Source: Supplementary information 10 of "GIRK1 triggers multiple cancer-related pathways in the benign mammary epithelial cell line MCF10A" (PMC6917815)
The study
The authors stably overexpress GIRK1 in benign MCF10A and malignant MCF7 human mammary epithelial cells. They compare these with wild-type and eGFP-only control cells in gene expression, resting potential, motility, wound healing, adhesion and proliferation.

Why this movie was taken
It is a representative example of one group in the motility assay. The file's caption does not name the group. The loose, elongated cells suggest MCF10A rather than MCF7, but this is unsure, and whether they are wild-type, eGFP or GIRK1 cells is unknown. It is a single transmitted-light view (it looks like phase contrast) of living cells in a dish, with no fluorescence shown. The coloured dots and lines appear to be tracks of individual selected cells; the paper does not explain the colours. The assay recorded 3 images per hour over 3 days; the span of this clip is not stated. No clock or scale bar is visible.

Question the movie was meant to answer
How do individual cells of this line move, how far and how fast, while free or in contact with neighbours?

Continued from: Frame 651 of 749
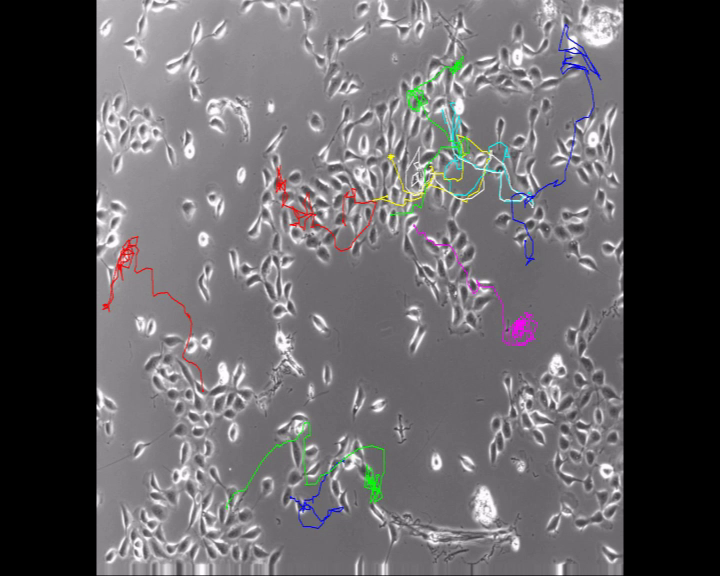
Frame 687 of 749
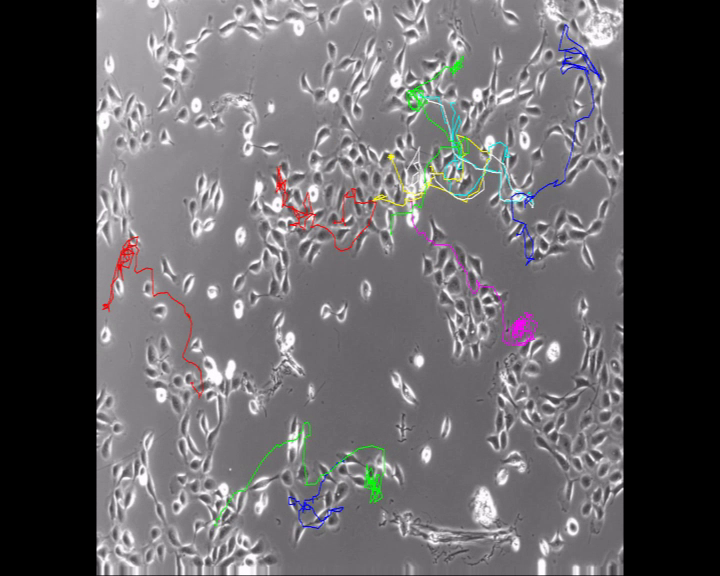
The central-left island is packing into a continuous, cobblestone-like patch while its margins keep shedding cells. In the close-up, the files above it shorten and flatten into broad, closely apposed cells by mid-interval, probably as cadherin contacts widen with density. Its marked cell scarcely moves, but nearby one slides to the lower edge.

Escape is stepwise: a lower-edge cell stretches out on a long tail, frees itself as a spindle, and then a shorter oval cell lies further out. A pair leaves the knot below on a thin strand, while a single cell just beyond it rounds up bright and gives way at the same spot to a two-lobed pair, consistent with division. The strand-joined pair drifting through open substrate at the end may therefore be these daughters rather than the pair that left the knot. A branched group also touches the island from the left, then parts from it.

Elsewhere, last interval's broad patches prove temporary. The left-edge group draws out into files and its marked cell doubles back, while the lower-right patch opens into elongated streams. A two-lobed bright cell above the island suggests division; most other bright cells remain ambiguous. The marked cell running upward through the packed cluster continues to its upper side.

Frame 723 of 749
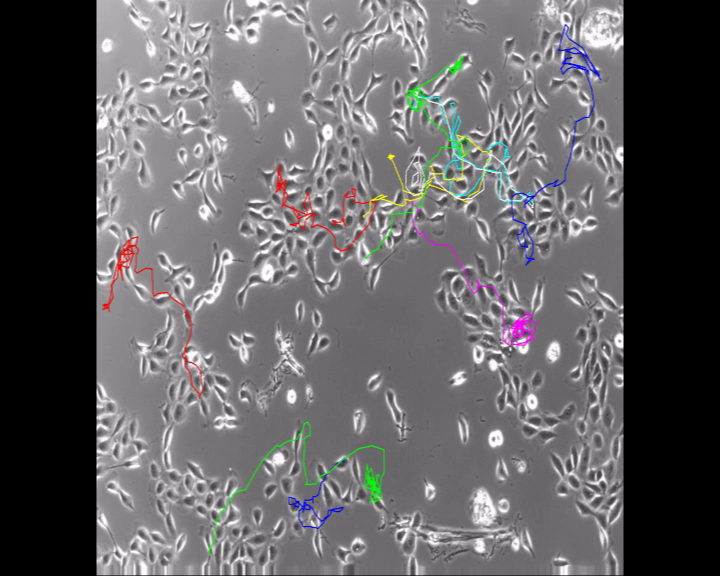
The central-left island keeps its packed core while its margin repeatedly reaches outward and withdraws, so cohesion and motility coexist in one group. In the close-up, its lower-left cells first gather into a broad lobe, then draw out into a narrow chain nearly reaching the cells below. By the end the chain has parted and the lobe is shorter, with a bright rounded cell at its edge. Leading cells probably pulled followers until a junction failed, and the rest recoiled.

The island's own marked cell still scarcely moves, but two others from the seam move downward, one edging in and one following the lower rim, so crowding limits cells unequally. In the open substrate, the strand-joined pair is met by a third cell; the three shorten and brighten apart, and then a two-lobed pair on a thin bridge and one separate cell follow. Three cells are present throughout, so rounding and re-attachment are likelier than division.

Beside the left edge, the marked cell retraces its own path upward, and a curved file forms near its route. The files below the curved-route cluster shorten into a more compact group.

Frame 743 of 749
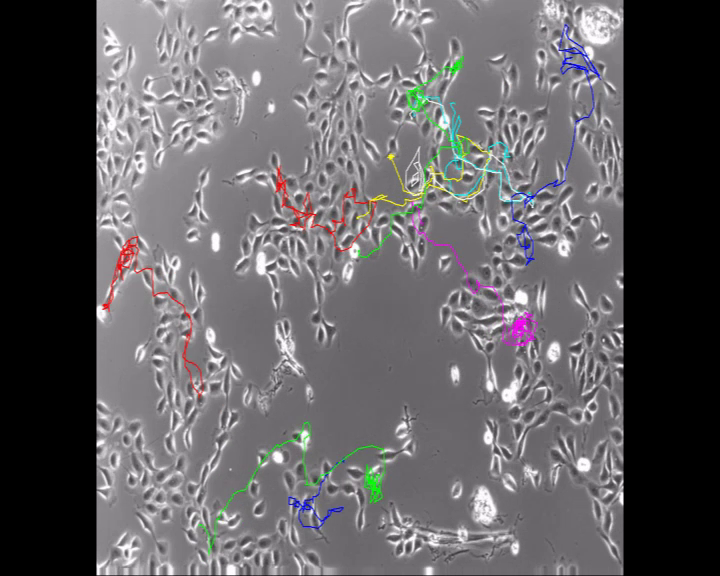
The central-left island is reaching outward again, this time picking up free cells. In the close-up, scattered cells above the middle debris are linked early to the island's lower edge as a branched chain, which by the end has become a strand tipped by a small cluster clear of the debris. A second, shorter strand hangs beside it. New cadherin contacts probably hold these cells while the strand contracts or its leaders steer.

Nearby, loose cells left of the debris first form a branching web with the left-edge group, then collapse toward it into a long vertical file.

Division still accompanies this movement: late on, two bright round cells, one at the island's lower-left edge and one in the gap beside it, become two-lobed.

The marked cell following the lower rim rounds up and advances little, perhaps pre-mitotic or weakly attached. The island's own marked cell barely moves, while the one in the lower-left chain turns back upward, so runs remain reversible near the movie's end.

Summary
Sparse mammary epithelial cells become a crowded, constantly rearranging population through migration, division and reversible adhesion. At frame 1 most are singles or small islands; by frame 743 cells cover about 3.5 times as much area. Some cells run early, others stay confined, and several confined cells later start directed runs (frames 193, 393, 451, 487). Confinement is not always rest: some pairs and trios turn around each other on the spot.

Islands grow by division and merging (frame 265), then stretch and split (frames 309–359). Coalescence leads around frame 451, streaming and opening around 487. From about 609 the central-left island fills and merges. By 687 it has a cobblestone-like core, but its margin still extends, sheds and recruits cells up to 743. Lamellipodial traction, myosin contraction and cadherin junctions probably compete throughout; none is labelled.

Frame numbers are the only safe times. The 749 frames hold just 104 distinct images, each shown for about seven frames. At three per hour they would span about 35 hours, or about 69 if every second image was used; the movie does not say which.

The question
Partly answered. Free cells move by intermittent, reversible runs separated by long local confinement. Contact can stall, redirect or carry a cell, and neither freedom nor crowding alone predicts travel. By frame 743, most marked cells lie about two to nine cell lengths from their starts (one length being about that of a compact single cell at the start), after folded paths of at least 13 to 27 cell lengths.

Speeds in micrometres per hour cannot be given without a scale bar or clock. The marked cells are few and selected, some tracks coincide and may count one cell twice, and some continue through apparent divisions. With the group unnamed, the movie says nothing about GIRK1's effect.

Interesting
First, cells switch between confinement and running, and some do so beside a division or a rotating group. One marked cell divides just before its run (by frame 193); two others leave groups they had circled in (by 451). Yin-yang pair rotation is known for epithelial cells on adhesive patches (PMC4824460). I am confident of the switching and the turning, not of the cause. Live Rac and junction reporters, with and without GIRK channel block, could test whether release from rotation sets the switching rate.

Second, tracks share routes: three follow nearly the same curve by frame 265, and another cell partly retraces a neighbour's path by 451. This could be cadherin-linked streaming or guidance by deposited matrix, but the first case is weak because two of its tracks almost coincide. Retracking with labelled nuclei, then staining laminin or blocking E-cadherin, would separate these.

Third, islands cycle between compaction and breakup, even at high density (frames 487, 651–687). Junction strength and traction may be near balance. I am confident of the cycles, only guessing at forces. Traction microscopy with labelled E-cadherin, plus graded myosin inhibition, could test whether tension peaks precede ruptures.

